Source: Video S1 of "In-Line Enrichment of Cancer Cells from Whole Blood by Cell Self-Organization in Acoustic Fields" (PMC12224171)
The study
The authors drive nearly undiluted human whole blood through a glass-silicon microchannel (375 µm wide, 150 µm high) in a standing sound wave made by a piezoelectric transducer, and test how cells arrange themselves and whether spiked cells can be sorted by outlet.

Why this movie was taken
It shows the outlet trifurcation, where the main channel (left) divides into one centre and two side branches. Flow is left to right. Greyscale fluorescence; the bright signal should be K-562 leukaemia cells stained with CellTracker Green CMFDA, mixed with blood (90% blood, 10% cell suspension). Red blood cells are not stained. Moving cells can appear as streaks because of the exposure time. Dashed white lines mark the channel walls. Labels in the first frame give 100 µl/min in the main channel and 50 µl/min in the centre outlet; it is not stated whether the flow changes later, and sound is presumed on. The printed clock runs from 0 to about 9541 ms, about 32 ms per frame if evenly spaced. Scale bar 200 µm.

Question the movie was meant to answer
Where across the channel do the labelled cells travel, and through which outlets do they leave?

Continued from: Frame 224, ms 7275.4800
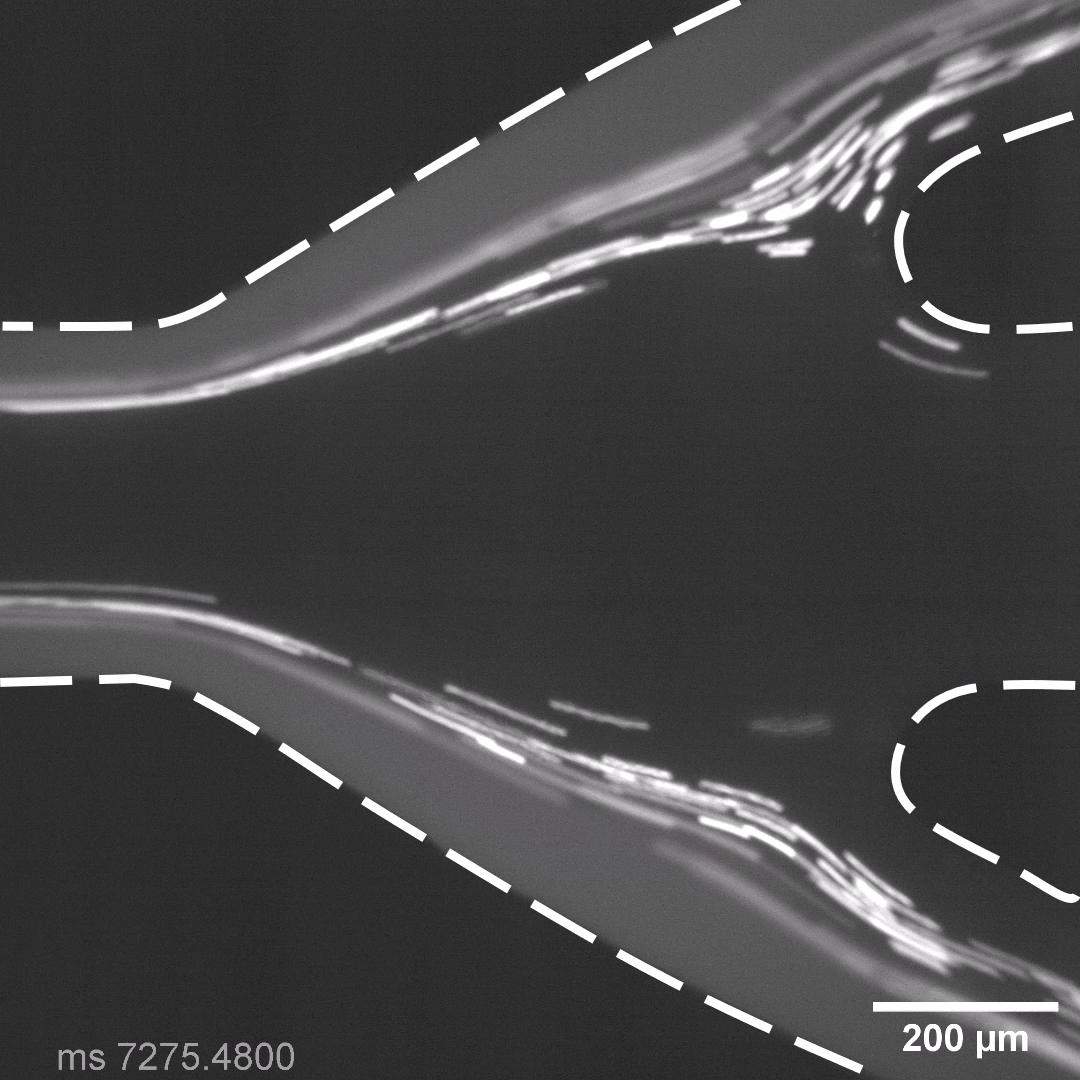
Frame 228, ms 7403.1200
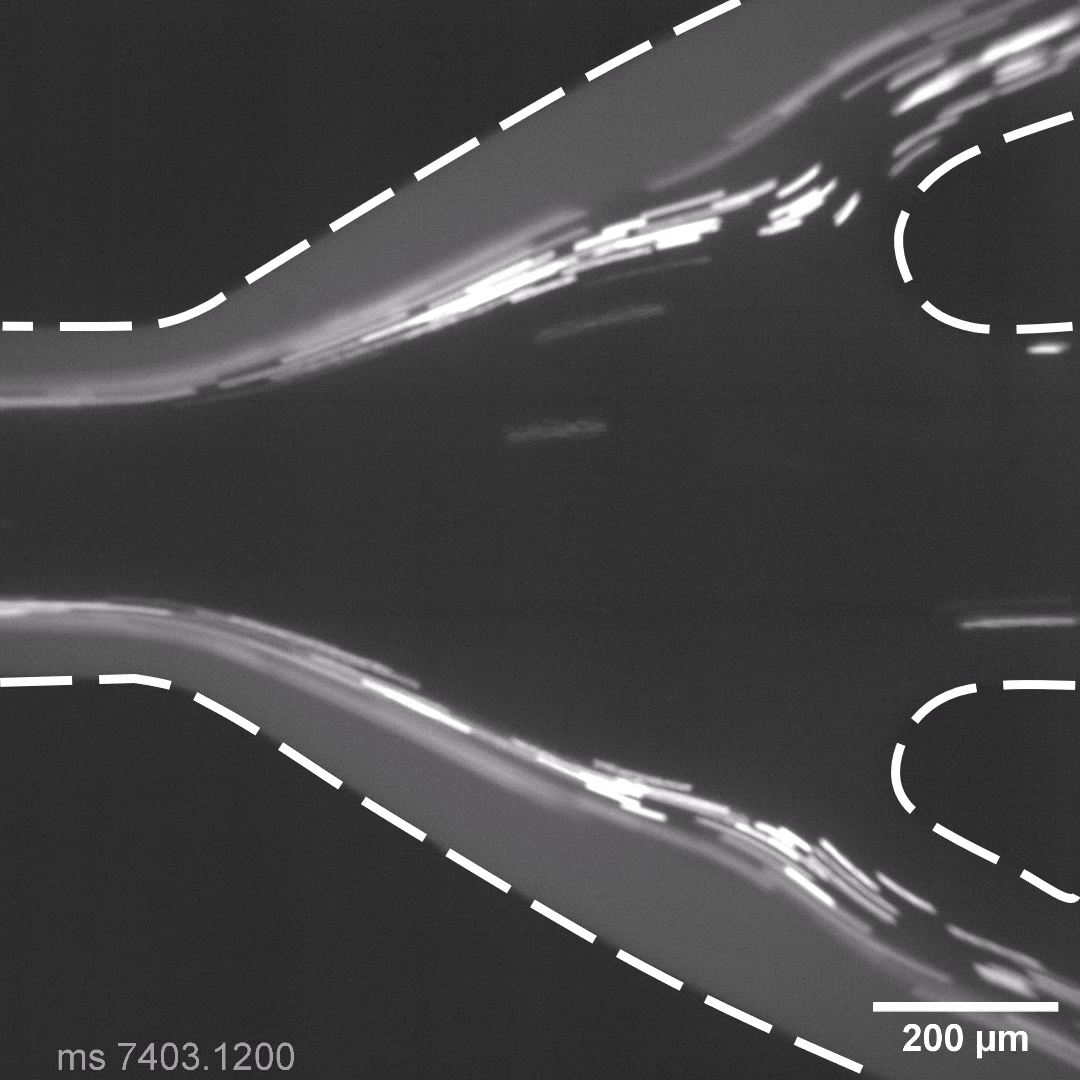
Sorting holds, but this interval finishes a leakage pulse on both sides. Two bright K-562 cells stalled beside each other at the upper tip, then rounded it core-ward. In the centre outlet they had drawn about 85 µm apart, with the trailing cell nearer the divider and now advancing at about 3 mm/s. Probably a small difference in release time and wall drag stretched the pair, one way a close group becomes a train.

At the lower divider, the undecided mottled cell probably entered the centre outlet. Two crisp cells then reached nearly the same point above the tip about 30 ms apart, and both curved into that outlet, so similar positions gave the same fate. No cells linger there now.

Faint, mottled cells entered about 45–65 µm inside the upper lane, and two now cross the widening. These cells travel well inside the packed red cells, far from the dividing streamline.

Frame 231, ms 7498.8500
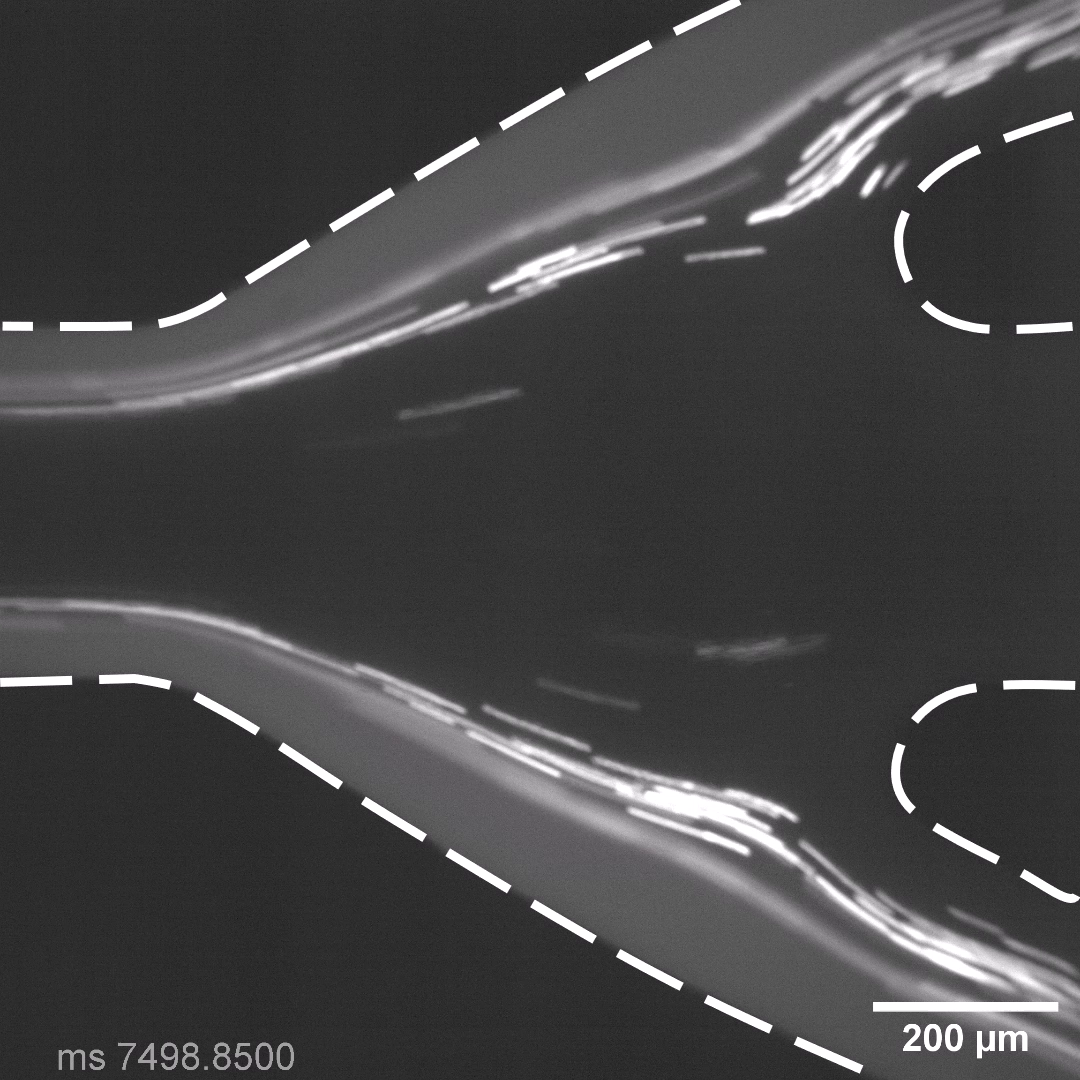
The sorting holds, and deep core cells now show their fate while the boundary lanes leak little. The two mottled K-562 cells crossing the widening probably entered the centre outlet within about 30 ms. The upper one had been tilting outward, then curved beneath its divider, so tilt predicts the outlet only close to the tip; upstream it just reflects the spreading flow.

In the lower core, two more cells probably kept their relative places, at roughly half and three-quarters of the distance from midline to lane, between the entrance and the widening. That fits cells following streamlines, without visible expulsion from the packed red cells over this short passage. Fainter cells are entering the upper core too.

At the upper tip, two near-stalled cells moved about 70 µm into the side branch, the opposite fate to the previous pair. Another now runs almost level just upstream, undecided. At the lower divider, cells at the tip followed the side branch.

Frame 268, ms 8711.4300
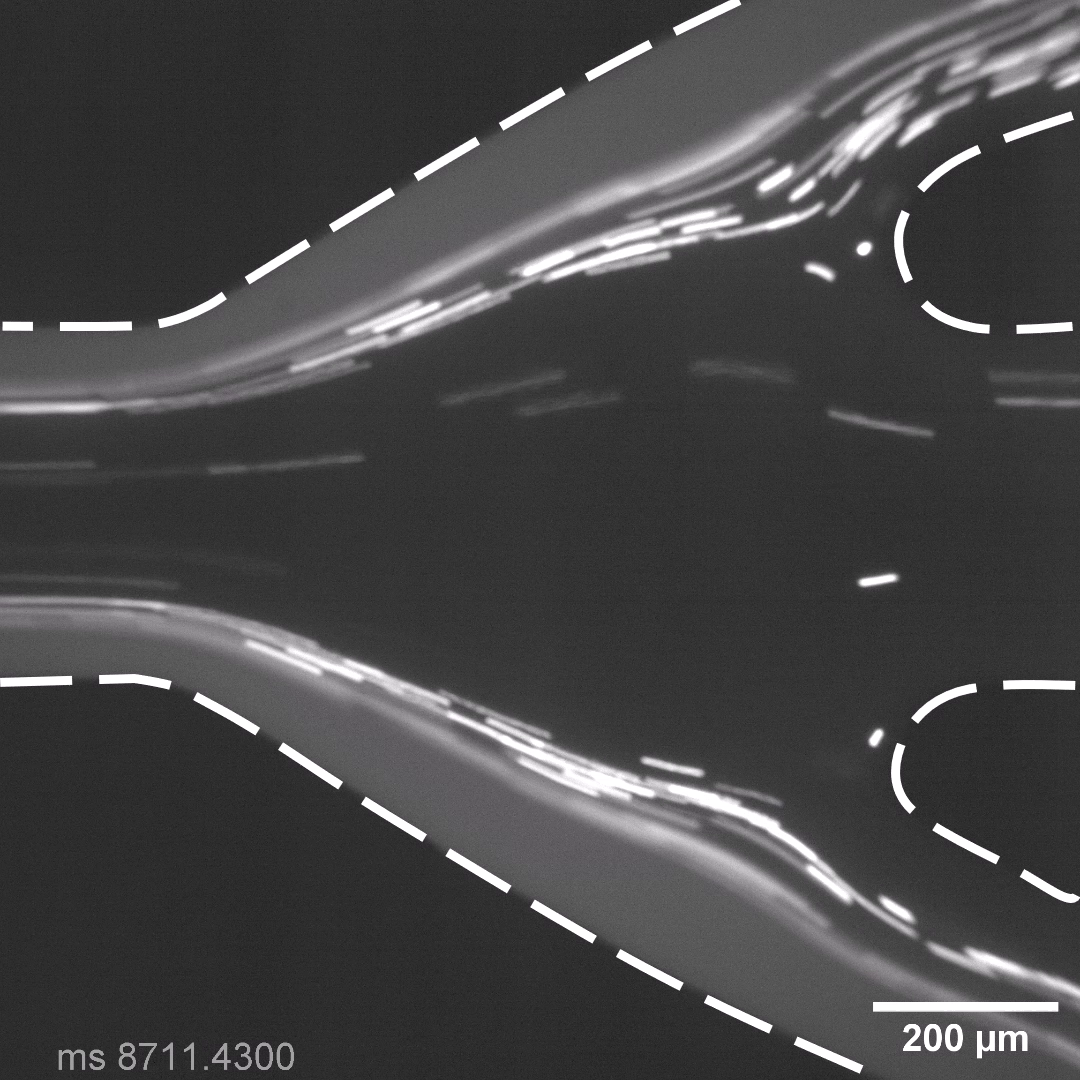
The sorting still holds, with K-562 cells filling both boundary lanes into the side branches, but one leakage pulse spanned the width of the red-cell core: about 160–190 ms into the interval, several cells crossed the widening almost abreast. Soon afterward, a faint cell passed within about 20 µm of the midline as the channel began to widen, a rare position. Such cells lie far from either dividing streamline. Probably they never escaped the packed red cells upstream, where crowding would slow their migration.

The upper core now shows the usual route in one exposure: different mottled cells run nearly level on entry, tilt outward in the widening, then curve into the centre outlet. Streaks shorten from about 165 to 110 µm as flow slows. A bright cell near the outlet leaves only about 40 µm, probably in a slower layer.

At the upper tip, one cell is almost stalled and another tilts core-ward; at the lower tip, a bright cell is rounding core-ward.

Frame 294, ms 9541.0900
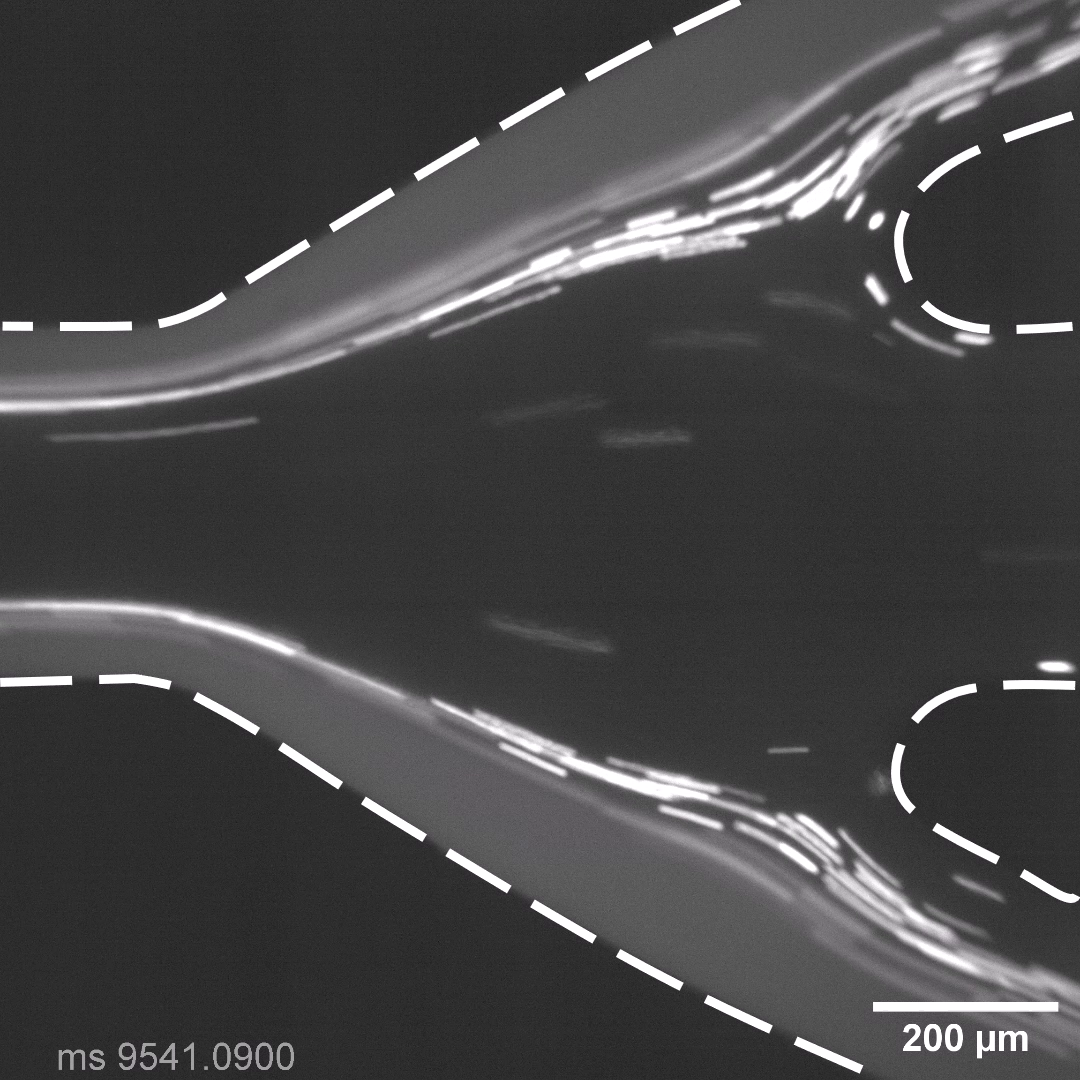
The sorting holds to the end of the 9.5 s clock: most labelled K-562 cells leave along the plasma–core boundaries into the side branches, while a minority leaks into the centre outlet in pulses. Lower-core cells, several nearly abreast midway through the interval, made one pulse; another is under way at the upper divider. There, a train of about three bright cells is rounding the tip core-ward, spaced out along its centre-outlet face, while a near-stalled dot just above remains undecided.

At the lower tip, a faint, diffuse cell has left a spot rather than a streak, so motion blur cannot explain its dimness. That favours veiling by red cells, defocus or both, meaning deep cells may be undercounted. A streak in the dark layer beside the lower divider again suggests red cells are peeled into that branch.

The movie therefore shows enrichment at the side outlets, not complete separation. Without a sound-off control, acoustic exclusion remains the probable cause.

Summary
In this near-whole blood, the standing sound wave probably drives the abundant red cells into a packed central core, leaving cell-poor plasma along both walls. The labelled cells are presumably K-562, although the labels here say "monocytes". In the paper's companion movie, blood was uniform with sound off; with sound on, red cells packed within about 0.2 s, and a K-562 cell moved about 50 µm inward, then reversed and stopped at the core edge. Opposite forces in plasma and packed red cells would therefore hold cells at that edge. Here sorting is complete before the field begins. From 0 to 9541 ms, the cells keep to the two plasma–core boundaries and follow the diverging flow into the side branches. Gaps in either lane refill at the same place, which fits uneven arrival.

A minority leaks into the centre outlet in pulses. Some cells stall at a divider tip and then round it core-ward (2170, 7403 and 9541 ms), more often at the upper divider overall; others cross within the core (5871 and 8711 ms). At 7243–7275 ms, cells about 25 µm apart near a divider probably took opposite outlets, as expected beside a dividing streamline.

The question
The labelled cells travel mainly in two narrow lanes at the plasma–core boundaries, roughly 80–85 µm from each wall in the main channel, each with a blurred band slightly nearer the wall; both leave by the side branches. A minority leaves by the centre outlet, carrying roughly 6% of the labelled light at the outlets. That figure is rough, because red cells veil cells and the lanes saturate. The frames at 0, 5871 and 7275 ms show the lanes well; those at 2170 and 9541 ms also show centre-outlet leakage.

The movie answers clearly for position and main route, but only partly for sorting efficiency: streaks overlap, red cells may hide deep cells, and the branches are seen only at their entrances. It shows no sound-off control; the companion movie supports sound as the cause of the packing, but in nearly still blood rather than at this outlet.

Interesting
1. *Some labelled cells stay inside the packed core, yet rarely near its midline (8711 ms).* Only about 3 of 219 sightings at the core's entrance lay within 20 µm of the midline. Crowding or too little time in the sound may stop cells escaping, or they may differ in size, density or stiffness; deep midline cells could also be hidden. Their presence is certain, the cause is not. Varying haematocrit and time in the sound field, then measuring cells from each outlet, would separate these.

2. *Blurred bands run in the plasma, nearer the walls than the sharp lanes (2170 and 7275 ms).* They lie about 15 µm wall-ward in the main channel and 45–50 µm in the widening, and carry roughly a third of the lane light. Their brightness does not follow that of the sharp lanes, so they are probably cells at another depth, where the acoustic force, streaming or core edge differs. I am fairly sure they are not reflections. Confocal imaging or focus-stepping would test the depth.

3. *A dark layer separates each lane from its divider inside the side branch, and faint cells sometimes travel there (9541 ms).* The outer red-cell core is probably peeled off too, giving boundary cells a margin at the cost of red-cell carryover. I am fairly sure. Counting red cells at each outlet while varying the flow split would test it.

